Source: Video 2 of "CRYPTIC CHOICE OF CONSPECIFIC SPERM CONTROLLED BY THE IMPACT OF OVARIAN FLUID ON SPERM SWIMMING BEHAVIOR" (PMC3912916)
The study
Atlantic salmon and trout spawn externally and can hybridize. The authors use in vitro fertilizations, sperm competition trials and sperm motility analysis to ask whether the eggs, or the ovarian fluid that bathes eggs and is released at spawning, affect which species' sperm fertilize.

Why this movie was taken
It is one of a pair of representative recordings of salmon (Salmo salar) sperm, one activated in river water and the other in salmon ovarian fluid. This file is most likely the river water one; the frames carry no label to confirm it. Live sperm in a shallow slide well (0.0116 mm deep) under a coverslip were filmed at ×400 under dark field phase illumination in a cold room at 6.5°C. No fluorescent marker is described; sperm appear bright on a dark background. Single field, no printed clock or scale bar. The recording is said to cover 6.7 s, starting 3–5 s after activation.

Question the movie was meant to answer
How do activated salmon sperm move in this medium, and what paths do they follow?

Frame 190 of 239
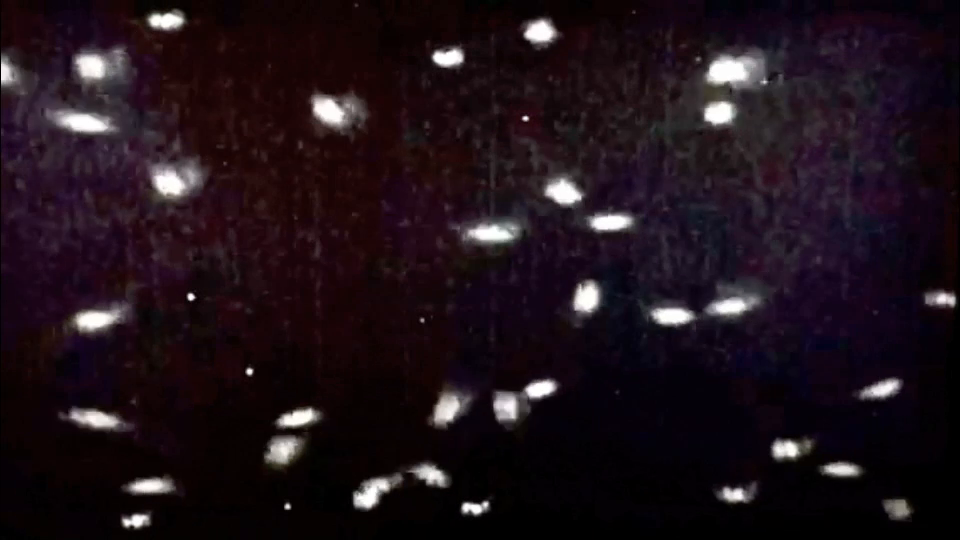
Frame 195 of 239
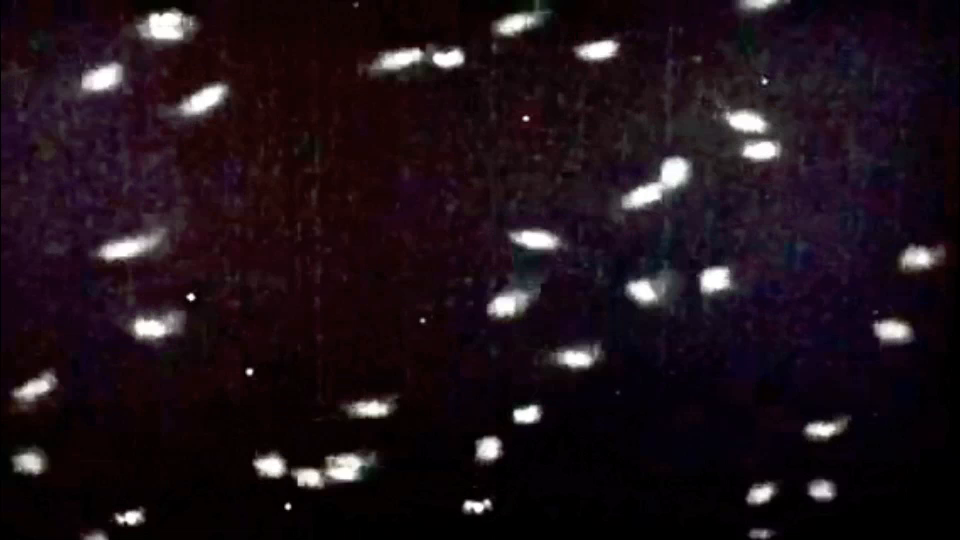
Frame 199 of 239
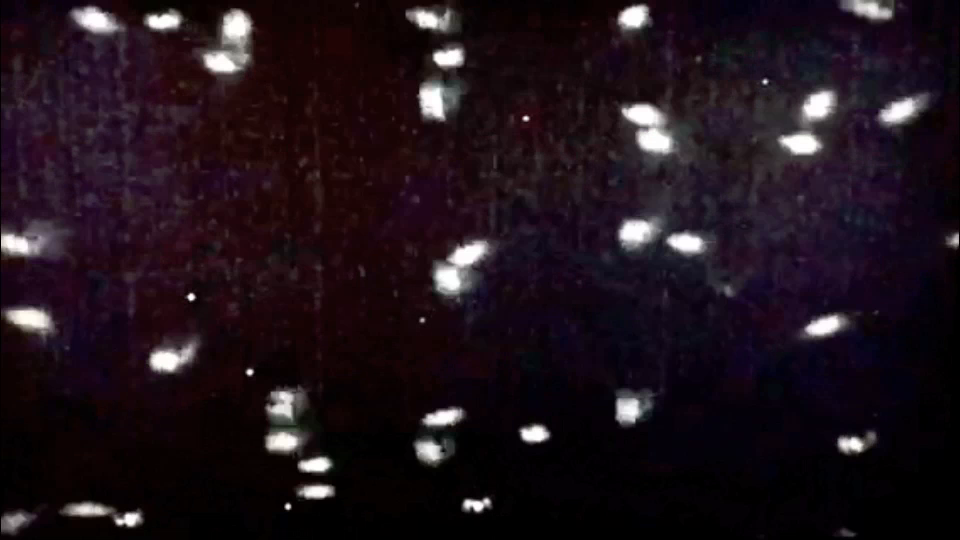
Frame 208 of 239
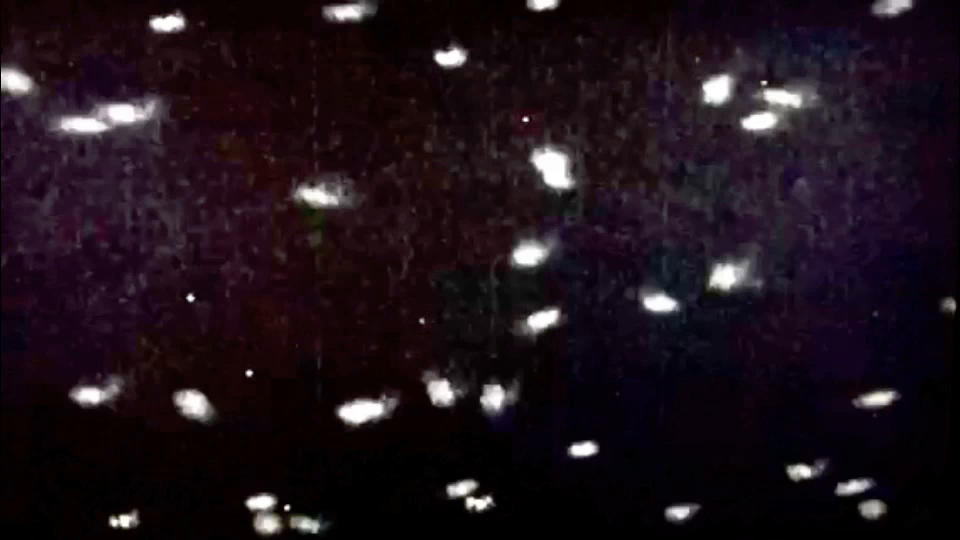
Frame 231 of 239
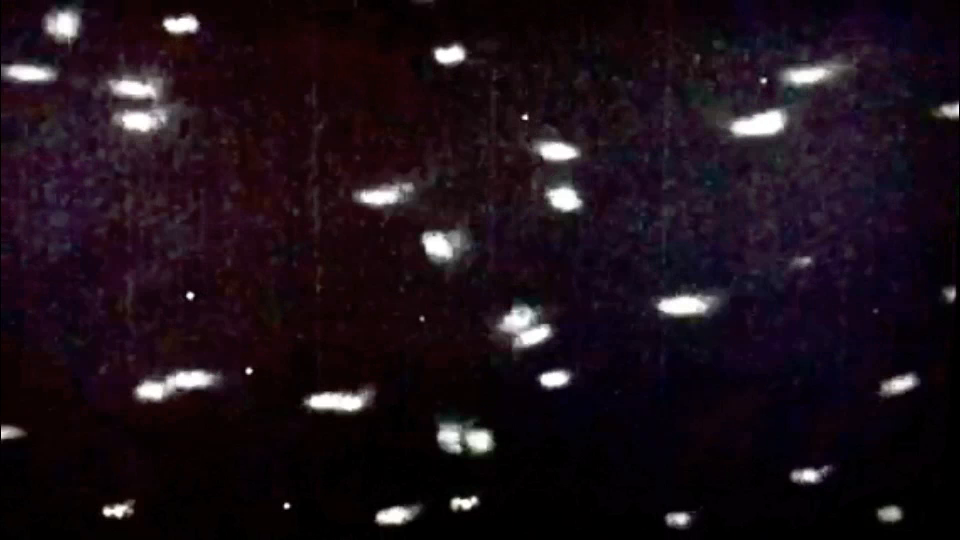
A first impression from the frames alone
Two sperm circle almost the same loop in opposite senses and pass through each other twice per lap. Seen: for about three laps one clockwise and one anticlockwise sperm move as near mirror images around overlapping loops. They meet at the bottom (near frames 192, 211 and 231) and at the top (near 179, 200, 219 and 239) without visible deflection. The clockwise head carries a hazy patch in most readable frames (174, 190, 204, 214, 224, 236) and its partner looks more compact. This mark stays with turning sense across crossings, so the cells appear to pass and not rebound. Inference: they lie at different depths, possibly one at each wall of the 0.0116 mm chamber, which is a local test of the opposite-wall explanation of handedness. Similar lap times alone would keep the meeting points nearly fixed for three laps, so coupling is not shown.

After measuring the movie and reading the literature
Sperm turning direction matches an optical blur
In one river-water recording, 48 of 54 clockwise sperm tracks showed a comet-shaped blur and 73 of 74 anticlockwise tracks did not, so two sperm sharing a loop probably pass at different depths, although depth was never measured and the second movie did not repeat the pattern among its few circling cells.

Two limits come first. Depth was not measured and cannot be from this file. And the only other movie, in ovarian fluid, did not repeat the pattern among its few tight circlers: 0 of 4 clockwise and 2 of 13 anticlockwise tracks had the blur.

Salmon sperm swim in circles in river water. The first reader noticed two, right of centre, circling overlapping loops in opposite directions and meeting twice a lap without deflecting, the clockwise one hazier. That is correct. After removing repeated frames, I followed both from frame 142 to the end, about five laps each. They cross nine times. Neither head turns back, and the hazy look stays with the clockwise cell in all ten intervals between crossings, though not in every single frame (51 of 55). They pass; they do not rebound. The loops are offset by 16-40 px, periods differ by about 6%, and the meeting points drift, so nothing calls for coupling.

I then scored the whole field, as the first reader proposed. The haze turned out to be a small comet pointing up and right in the picture whichever way the cell is heading, so it is not a simple trailing tail. It was present in 48 of 54 clockwise tracks and absent in 73 of 74 anticlockwise ones. A separate haze measure gives AUC 0.935. Tracks are not independent cells. Clockwise cells also lay lower in the field and had slightly wider, slower loops, and the outer blur area did not differ, so blur is not their only difference; still, the split held in all four regions where both senses occurred.

The likeliest explanation is depth: off-axis defocus gives a flare to cells out of focus, and the chamber is 0.0116 mm deep. If cells turn one way relative to their wall, those on opposite walls look mirror-imaged from one side. I put this at about 70%. One stationary cell in ovarian fluid carries the comet, which suggests that circling does not create it, but that is a single cell. In that movie there is only a weak overall lean the same way (rho 0.26, 158 tracks). Two sperm types sorted by depth, or a three-dimensional beat lit obliquely, remain possible.

The paper reports circular paths in water and draws loops without direction (Figures 4 and 5). The nearest paper I opened shows human sperm keeping one rolling sense at both chamber surfaces. What is left as new is the link between turning sense and blur in this one salmon recording. A focus series on each wall would test the cause.

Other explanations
1) Collision and rebound of the pair: about 2%. It would need heads to reverse in a frame or two and marks to swap; neither is seen at 9 of 9 crossings. 2) The flare is the flagellum or a three-dimensional beat lit obliquely, differing with turning sense: about 12%. For: only one stationary cell controls for this. Against: the flare is fixed in the lab at all headings. 3) Two sperm types of opposite intrinsic handedness at different depths: about 12%. For: loops differ slightly in width and turn rate, and the sd1 circlers do not follow the rule. Against: nothing direct; not separable without depth tracking. 4) Position or illumination gradient: about 4%. For: CW cells lie lower and haze rises slightly with y. Against: the split persists in all four regions tested. 5) Phase locking of the pair: not shown; similar periods suffice.

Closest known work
Nearest opened: PMC8249298 (passages): asymmetric planar beats give circles, sea urchin sperm circle at boundaries, and human sperm keep one rolling sense at both the upper and lower chamber surface. Same idea of a fixed chirality checked at both walls; it differs in species, and the passages read do not score circling sense by wall. PMC9502204 (passages): mouse sperm have conserved clockwise path chirality; not two walls. PMC8430650 (passages): rainbow trout sperm tumble or circle in water with asymmetric beat and go straight in ovarian fluid; no handedness in the passages read. PMC4031982 (passages): beat chirality and wall together set sideways motion in human and bull sperm. PMC13187331 (passages): bull sperm circling mostly one way at pillars. PMC4438609 (abstract only): bacteria circle near walls. Mirror-imaged circling at opposite walls is general knowledge and geometry. Left as new: only the link between turning sense and an optical flare in this one salmon recording, which I did not find in an open paper.

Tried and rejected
A two-Gaussian fit lost the clockwise head at the first overlap, as did two phase-model trackers; replaced by hand-seeded, centroid-refined positions. First-pass haze used a looser filter and was replaced. Most 'still' objects in a check are debris dots, not cells, and were not used as controls. 'Nearly the same loop' and 'fixed meeting points' are softened by centre offset and drift. My earlier statement that position plays no part is narrowed: CW cells do lie lower in the field. The general claim is narrowed to this recording because sd1 circlers did not follow it.

